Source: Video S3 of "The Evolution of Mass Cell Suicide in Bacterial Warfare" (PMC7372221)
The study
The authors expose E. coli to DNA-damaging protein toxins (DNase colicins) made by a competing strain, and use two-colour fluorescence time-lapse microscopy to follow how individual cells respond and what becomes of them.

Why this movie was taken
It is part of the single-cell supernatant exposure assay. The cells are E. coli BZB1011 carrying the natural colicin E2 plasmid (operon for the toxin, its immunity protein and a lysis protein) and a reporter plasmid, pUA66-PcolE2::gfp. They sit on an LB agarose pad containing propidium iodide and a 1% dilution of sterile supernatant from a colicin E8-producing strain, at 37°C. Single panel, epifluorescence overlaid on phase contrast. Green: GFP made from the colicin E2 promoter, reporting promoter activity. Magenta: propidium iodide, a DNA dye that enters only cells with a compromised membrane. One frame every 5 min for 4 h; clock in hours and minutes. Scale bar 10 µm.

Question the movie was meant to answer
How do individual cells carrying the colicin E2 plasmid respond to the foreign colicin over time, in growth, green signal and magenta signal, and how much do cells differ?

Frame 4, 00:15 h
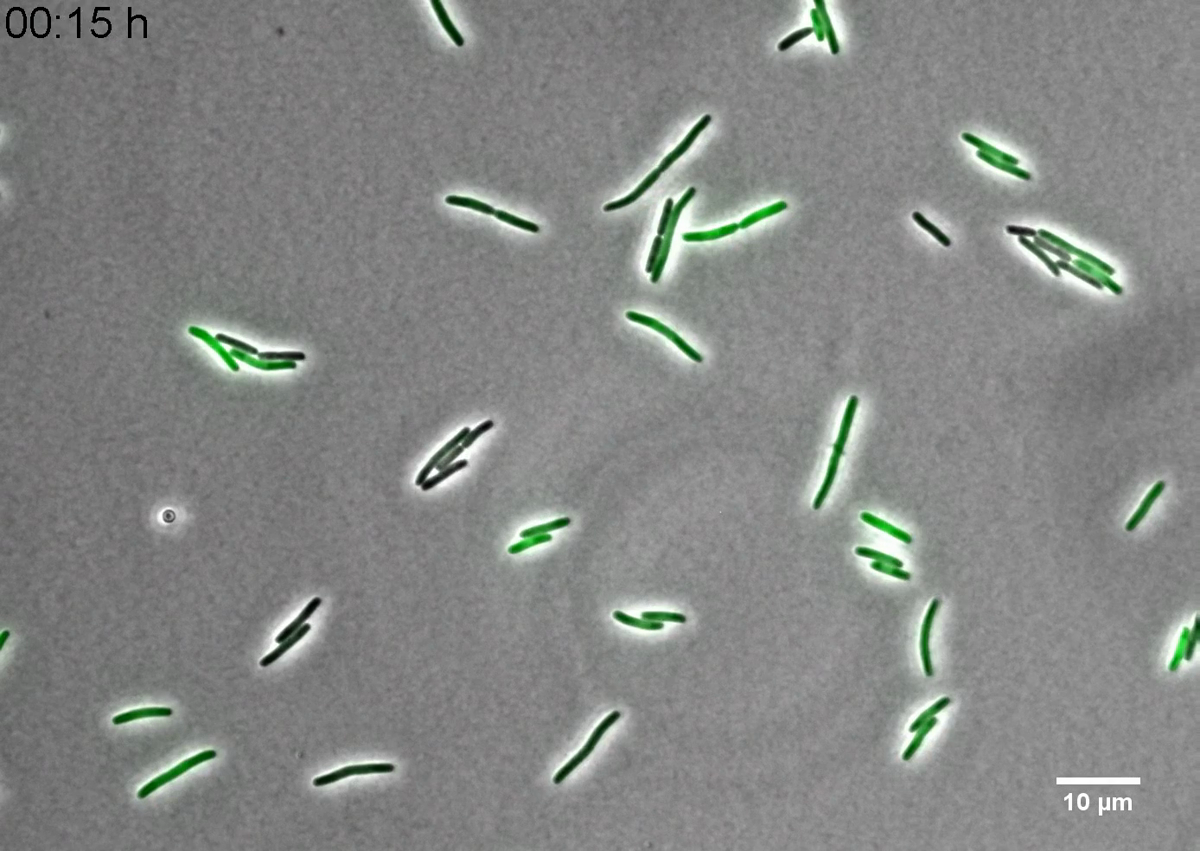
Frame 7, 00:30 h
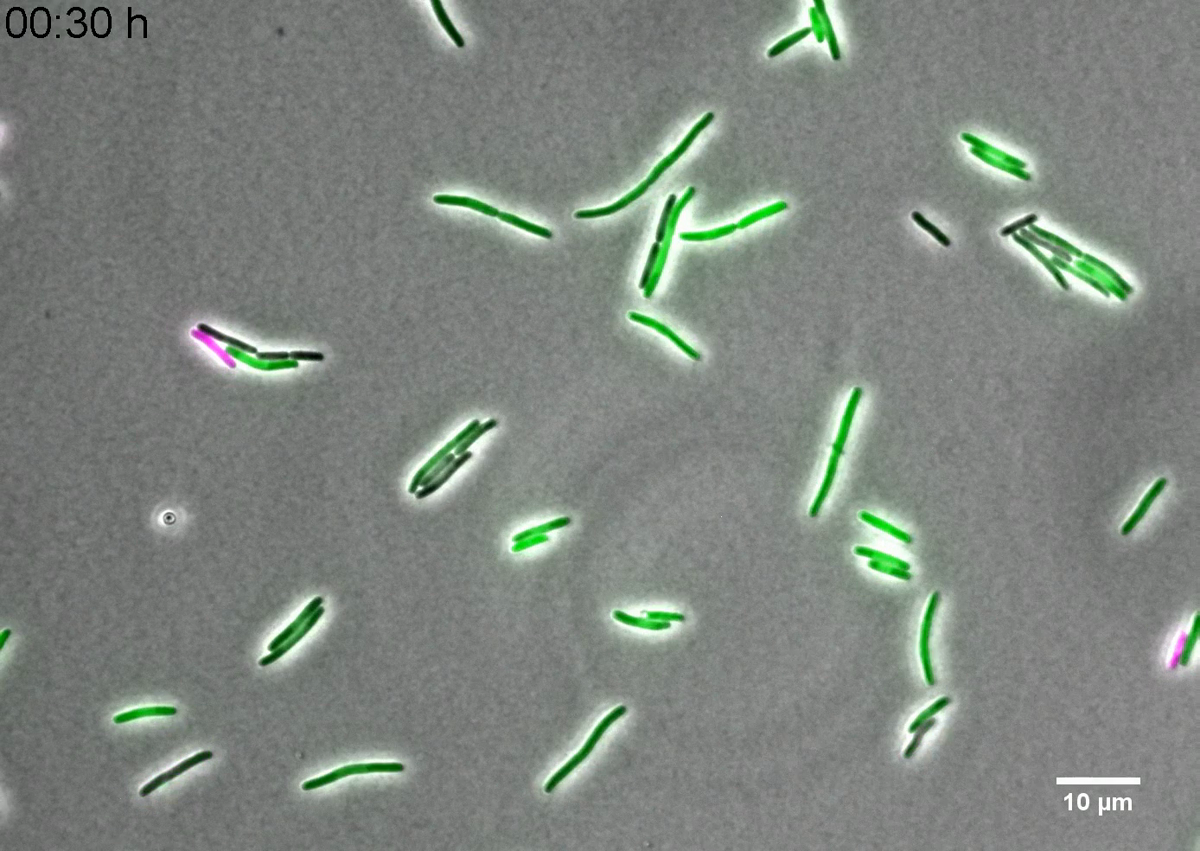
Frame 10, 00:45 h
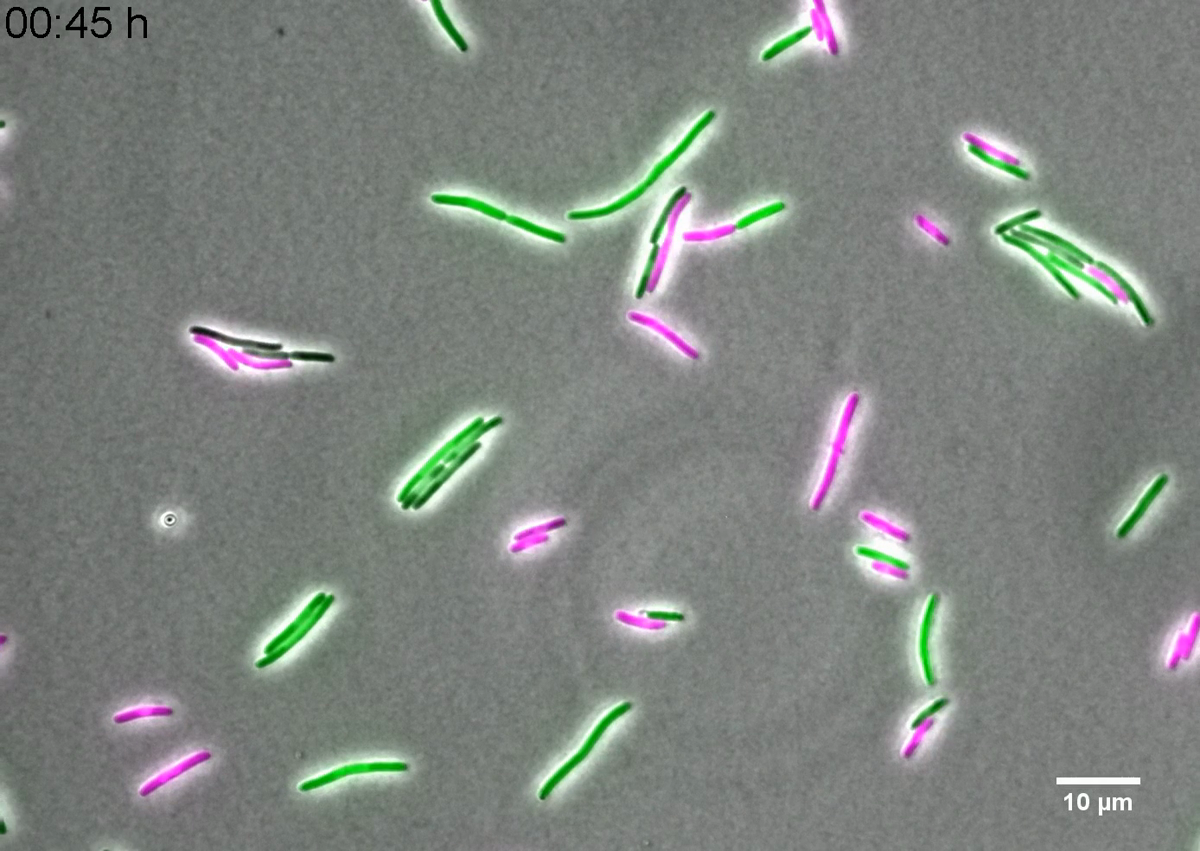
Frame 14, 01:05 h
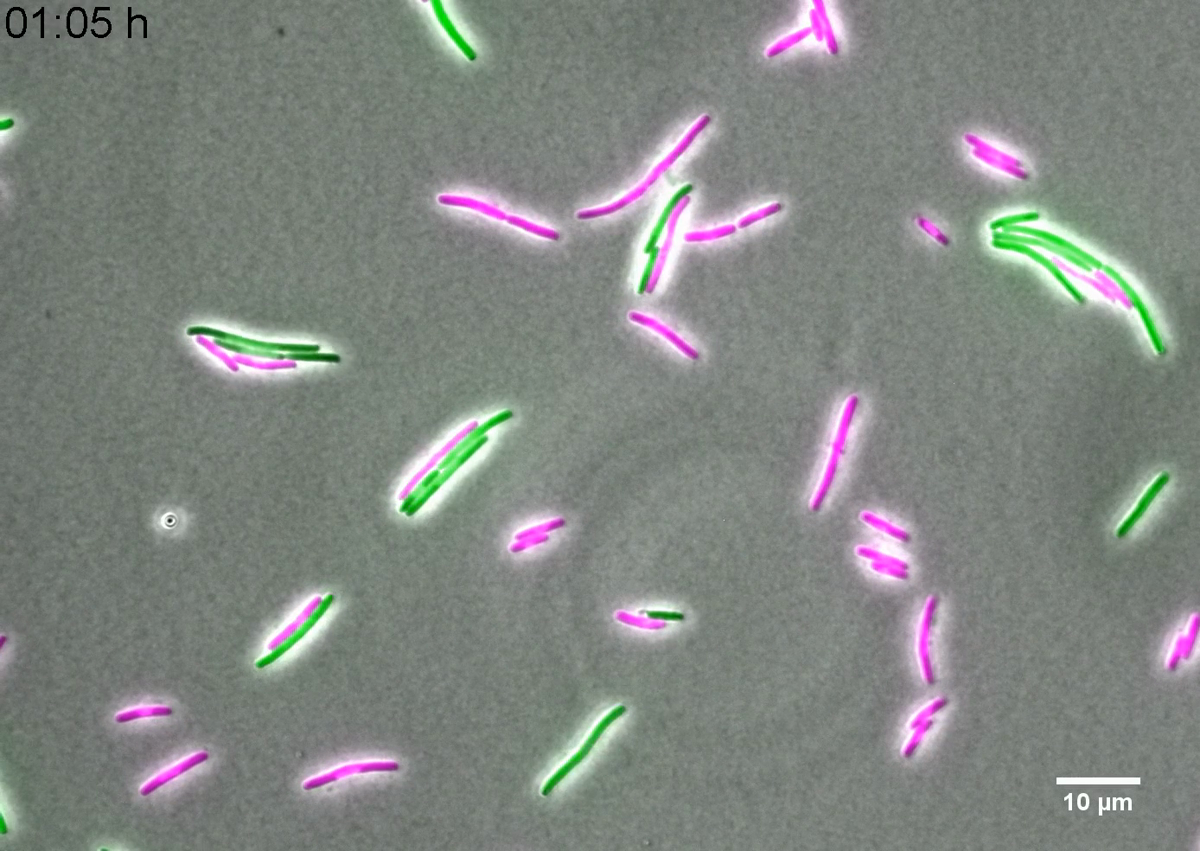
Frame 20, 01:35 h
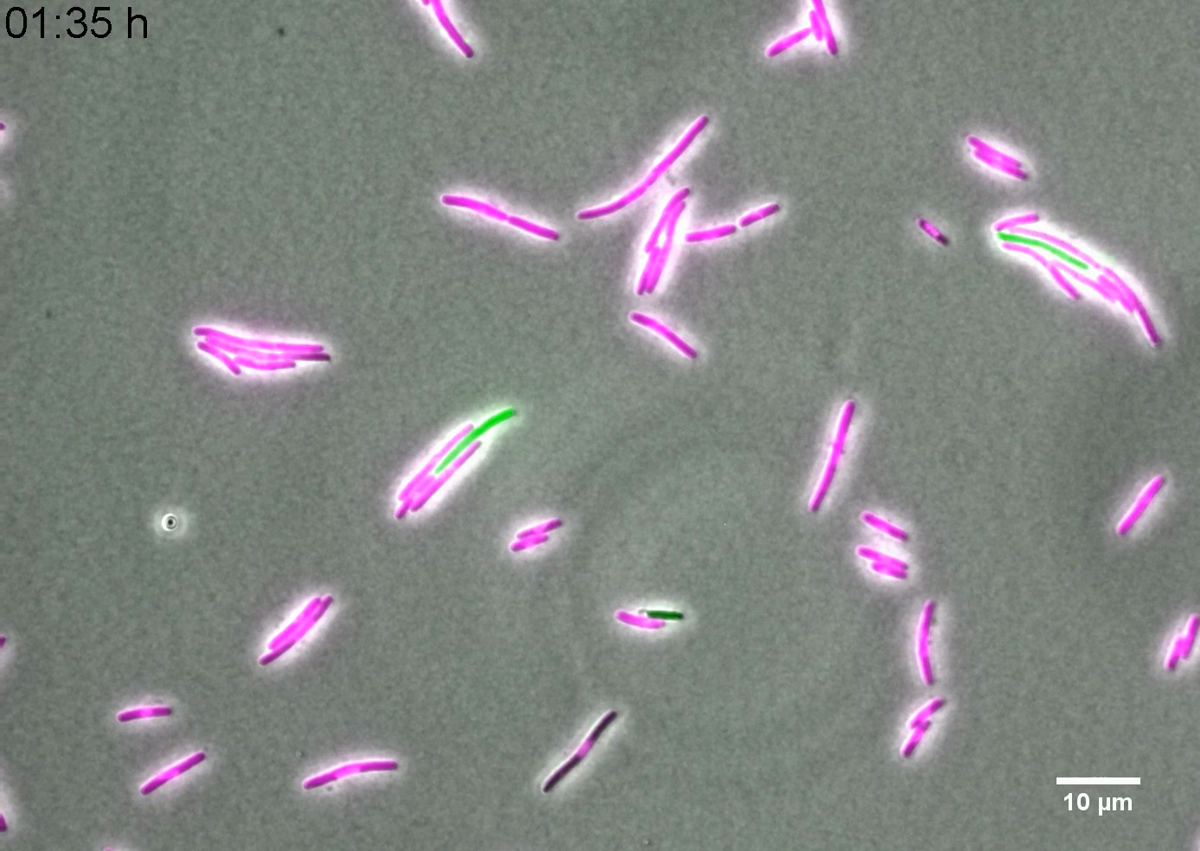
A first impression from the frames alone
High promoter output does not fix lysis time: some cells stay strongly GFP-positive far longer than others. Seen: early bright rods lose GFP and stain within about 10-30 min of becoming bright, but the protruding central filament and the last right-hand filament are bright from about 00:40-00:50 and lyse only at about 01:40-01:45. So late death is not only late induction; the delay between strong expression and lysis also varies. Established: lysis-gene expression in ColE2 is also controlled after transcription, including by CsrA, which the transcriptional GFP reporter cannot see. Inference: a second timer, or dilution of lysis protein by growth in still-elongating cells, sets when toxin is released.

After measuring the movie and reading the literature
Time from toxin switch-on to bursting varies
In 38 tracked bacteria the wait between clear switch-on of the toxin genes and bursting ranged from about 12 to 61 minutes, a real spread of a kind that earlier studies of this same toxin system had already described and modelled.

E. coli carrying the colicin E2 plasmid answer a foreign DNA-cutting colicin by switching on the E2 promoter and then lysing. The first reader noticed that some cells stay bright far longer than others before bursting, and suggested a second timer or dilution by growth. Neither cause can be tested directly here: the movie has no readout of lysis protein or CsrA, and the one test available, growth against delay, gave no significant support in 11 isolated cells.

The observation itself holds. In 38 lysing cells followed backwards, the time from 100 GFP units to GFP loss had median 28 min and range 12-61. It stays spread in 17 mostly isolated cells and in 26 cells that never reach the display limit. Five of 38 stayed above that level for more than 40 min, the protruding central filament longest at 61 min. In 4 of 4 neighbour pairs with matched onset, the two cells burst 10-20 min apart (one pair viewed). Lysis did not occur at one GFP concentration: never-clipped cells peaked between 117 and 220 units.

Several measurements cut against a strong reading. The brightest cells, including the reader's central filament, are clipped in display, so their steady brightness is not evidence. The last right-hand filament could not be tracked cleanly. Without six slow cells the spread is about 6 min, near one frame, and onset explains at least as much of lysis time as delay does. Slow risers wait longer (rho -0.53), so ordinary promoter strength may account for much of it. The shortest delays depend on the threshold.

In other movies, the colony-edge movie S5 also shows a spread, coarsely (1,483 events); S1 has a single lysing cell; S4, without the colicin plasmid, turns bright without staining.

The source paper plots this same dataset in Fig 2C, aligned to lysis, with about 50 min of GFP rise, and states that promoter activity is not sufficient because the lysis gene is further regulated; it does not report the spread in delay. The biology was in print before: single-cell work in BZB1011 concluded that release follows lysis-gene expression and not a colicin threshold; CsrA was shown to set the delay, with a modelled broad distribution in the wild type; a stochastic model predicted broad lysis times. What is left is a finer measurement under a foreign DNase colicin. I score it low: real, but known.

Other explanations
1. Promoter strength alone (slow accumulation to a common lysis-protein level, no separate timer): about 50% as a main contributor, overlapping with the best explanation. For: slope vs delay rho -0.53, pair G. Against: pairs B, E and O have similar early rise and different lysis times.
2. Dilution by growth (the reader's second option): about 15%. 11 isolated cells: early elongation vs delay rho 0.25-0.37, p 0.26-0.45. Right direction, not significant, too few to exclude. Elongation slows after onset in most. Faster growth goes with later onset (rho 0.86 at 60 units; 0.52, p = 0.10 at 100).
3. Artefact of overlap, clipping or threshold: rejected for the existence of the spread (isolated cells, never-clipped cells, several thresholds), accepted for plateaus, peak brightness and the very shortest delays.
4. Toxin damage slows protein synthesis in some cells so that lysis protein stalls: about 20%, not separable here. The paper defines a killed, non-staining class.
5. Phototoxicity or bleaching: under 5%; inferred from shared field and exposure, not tested.

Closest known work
Nearest: PMC5916893 (opened, passages): CsrA sets the cea-cel delay; for the wild-type ColE2 plasmid its model gives about one hour and calls the delay 'broadly distributed'. Differs: mitomycin C, mean delays measured in reporter strains, 15-min frames; wild-type spread modelled, not measured.
PMC5157957 (opened, passages): stochastic ColE2 model (LexA-RecA, CsrA, sRNA); CsrA delays lysis gene expression, broad lysis-time distribution, compared with time-lapse data. There time runs from SOS induction, not from a GFP level.
PMC4353708 (opened, Results and Discussion): single-cell cea and cel reporters in BZB1011; release depends on cel expression, not a particular colicin concentration.
PMC7055308 (opened, passages): cea onset to lysis 15-35 min by strain and carbon source; averages, not the spread.
PMC7372221 (source, opened). PMC6974158 (search opening only): noise in a ColE2-based artificial operon.
Left as new: only the measured per-cell distribution of GFP-onset-to-lysis delay under a foreign DNase colicin at 5-min resolution.

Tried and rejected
TV-L1 flow gave no output, replaced by ILK flow. Eight crowded-cluster tracks (A3, K2, K4, K6, K7, Q1, U1, Z1) dropped for contaminated traces, including the reader's last right-hand filament. Plateaus and peak brightness as evidence rejected after finding display clipping. Delay vs peak GFP: rho 0.01, peaks capped, so not interpreted. Growth dilution: no significant relation, n = 11. A paper search with the word 'delay' in PMC4353708 matched nothing, so the text was read directly.

